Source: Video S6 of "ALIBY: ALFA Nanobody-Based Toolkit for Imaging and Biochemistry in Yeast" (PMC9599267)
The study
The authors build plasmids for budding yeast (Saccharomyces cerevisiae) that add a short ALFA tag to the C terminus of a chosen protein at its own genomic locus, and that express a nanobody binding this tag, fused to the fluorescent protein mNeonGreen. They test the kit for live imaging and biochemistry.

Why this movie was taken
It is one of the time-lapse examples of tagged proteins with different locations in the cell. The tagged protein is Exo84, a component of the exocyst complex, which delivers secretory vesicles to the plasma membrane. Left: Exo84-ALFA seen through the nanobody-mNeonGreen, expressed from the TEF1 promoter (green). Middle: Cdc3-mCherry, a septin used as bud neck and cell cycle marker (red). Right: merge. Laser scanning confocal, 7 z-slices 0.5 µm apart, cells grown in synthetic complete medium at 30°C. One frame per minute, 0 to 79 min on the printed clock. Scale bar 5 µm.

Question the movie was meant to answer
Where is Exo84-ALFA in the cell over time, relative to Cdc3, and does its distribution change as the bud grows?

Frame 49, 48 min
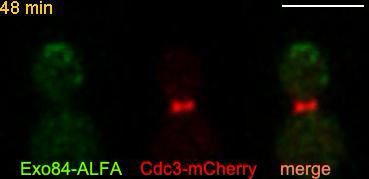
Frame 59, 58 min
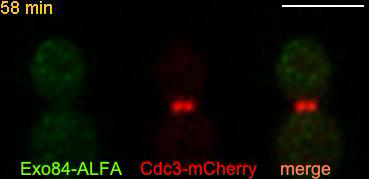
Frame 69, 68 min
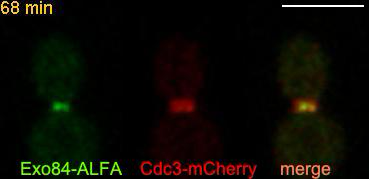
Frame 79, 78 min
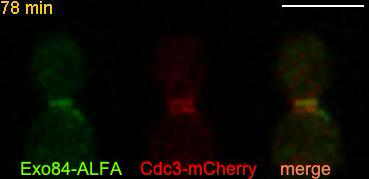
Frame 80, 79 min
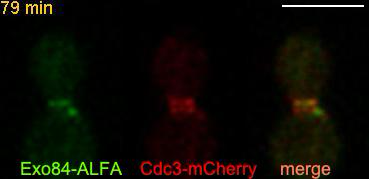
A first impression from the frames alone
Septum-stage Exo84 moves from mid-neck to the daughter-side septin ring. Seen: Exo84 is centred between the Cdc3 layers during narrowing (frames 69-73). From about frame 75 its peak lies mostly along the daughter-side ring and it broadens into a bar there, with an even span at frame 76. Because it was centred minutes earlier, a fixed channel offset is an unlikely cause. Known: daughters receive Ace2-driven septum-degrading enzymes. Inference: the daughter's division membrane may keep more tethering than the mother's, perhaps while the mother redirects its exocyst to a new site. The background does not describe this asymmetry. It is one cell and the shift is close to the resolution limit.

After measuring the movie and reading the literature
Vesicle tether lingers on the daughter's side
In the one dividing yeast cell filmed, a protein that helps dock secretory vesicles sits near the middle of the closing neck, then fades there and on the mother's side while more of it stays on the daughter's side for the last few minutes of the movie.

What cannot be tested comes first. There is one Exo84 cell, no membrane marker, no second exocyst subunit and no mutant, so nothing here shows that this is general or why it happens.

Exo84 is part of the complex that tethers secretory vesicles. Late in this movie the septin collar has split into two layers, on the daughter and mother sides of the neck. In this cell, 1 of 1, Exo84 takes a side as the neck signal fades. Its fitted centre is 105.8-106.5 px in frames 68-73, close to the midpoint of septin layers at about 101.6 and 109.1. It is 104.6 at frame 74 and 102.7 at frames 79-80, about 0.21 µm toward the daughter, while the septin layers stay put. Both halves of the neck shift. The asymmetry favours the daughter in 5 of 6 frames from 75 to 80; frame 76 is nearly even.

'Moves' is too strong. From frame 72 to 80 the daughter band falls from 80 to 52, the centre from 128 to 32 and the mother band from 81 to 22. The daughter's share lasts longer.

Some measurements weaken the picture. In frames 75-78 the peak is still between midline and daughter layer. The early signal leans toward the mother. Cytoplasm registration finds almost no channel offset, whereas neck proteins in other movies suggest about a pixel toward the mother with wide scatter. The absolute position is therefore uncertain, but a fixed offset cannot make the change. Red brightness also fluctuates between layers.

A bright Exo84 spot appears beside the mother's septin layer in frames 78-80. Its box is weakly raised from frame 74, so the order of the two events is open. In wild-type cells active Cdc42 gathers next to the old division site after ring contraction, so redirection in the mother is a reasonable contributor. Daughter-specific enzyme secretion is another: Cbk1 acts on exocyst Sec3 to promote vesicle fusion. Both are inference.

The paper says only that Exo84 shifts to the neck during cytokinesis. Fig. S2f, Fig. 2 and Fig. S1 do not describe a side. The nearest paper opened, PMC10468069, places Sec8 and Sec3 at the division site but does not, in the passages read, give a side. What remains new is a late daughter-biased Exo84 pool in one cell. Imaging about twenty necks with a membrane marker, in wild type and ace2 mutants, would decide whether it is a rule.

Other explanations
1) Fixed channel offset: cannot produce a change within minutes; cytoplasm registration is stable over frames 66-80. About 5% as cause of the change; it does leave the absolute position uncertain by about 1 px. 2) Tilt, z-sampling or deconvolution in a 7-slice maximum projection: septin peaks keep position and spacing and both halves shift, but red brightness fluctuates between layers in 75 and 80. About 10%. 3) Few-vesicle fluctuation or a side chosen at random in each cell: 5 of 6 late frames agree, but only one cell and frame 76 disagrees. About 50-60% against generality. 4) Mother redirects its exocyst to a new site beside the neck: fits the patch in 78-80 and its weak rise from 74, coincident with the shift. About 50% as contributor; untested. 5) Daughter-specific Ace2/Cbk1 hydrolase secretion: fits known biology (Cbk1 acts on Sec3). About 25%; untested. 6) Bleaching: background green about 24 to 23 from frame 69 to 80, and has no side preference. Rejected.

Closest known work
Nearest: PMC10468069 (opened): Sec8 and Sec3 localise to the division site, Cbk1 acts on exocyst Sec3 to promote fusion of hydrolase vesicles, and septum cutting is by daughter-specific secretion. Same: exocyst at the late division site, linked to separation. Differs: passages read do not say on which side of the septum the exocyst lies. PMC3582507 (opened): in wild type, active Cdc42 concentrates next to the division site after ring contraction; Rho1 sustains secretion at the neck through Sec3. Same: predicts a polarity site beside the neck. Differs: no exocyst side in passages read. PMC4951512 (opened): review; exocyst moves to the neck at mitotic exit, and its reference list includes Eng1 at the daughter side of the septum. PMC12578440 (opened): fission yeast septin and Sec3 single then double rings; cites Dobbelaere and Barral 2004, not opened. PMC5895073 (opened): Sec8 at the division site needs the actomyosin ring. PMC9671497 (opened): all exocyst subunits tagged; passages read do not treat late cytokinesis. PMC13200705 (opened): bud-tip exocytosis. Left as new: a daughter-biased Exo84 pool late in division, in one cell. Papers were read by passages, and classic closed papers were not available.

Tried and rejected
'Moves' is rejected as wording: the daughter band is 55, 80 and 52 at frames 69, 72 and 80 while centre and mother bands fall, so loss elsewhere with retention fits better than transport. My earlier statement that the shift starts 3-4 min before the mother patch is withdrawn: the patch box is weakly raised from frame 74. My earlier statement that offset correction puts the early phase exactly on the midline is softened, because the controls disagree and corrected bands still lean to the mother in 66-70. Thresholded centroids for frames 61-65 were unstable and not used. Registration before frame 60 is contaminated by bud-cortex signal. The mother lean at first arrival (frames 65-66) is weak and was not pursued.

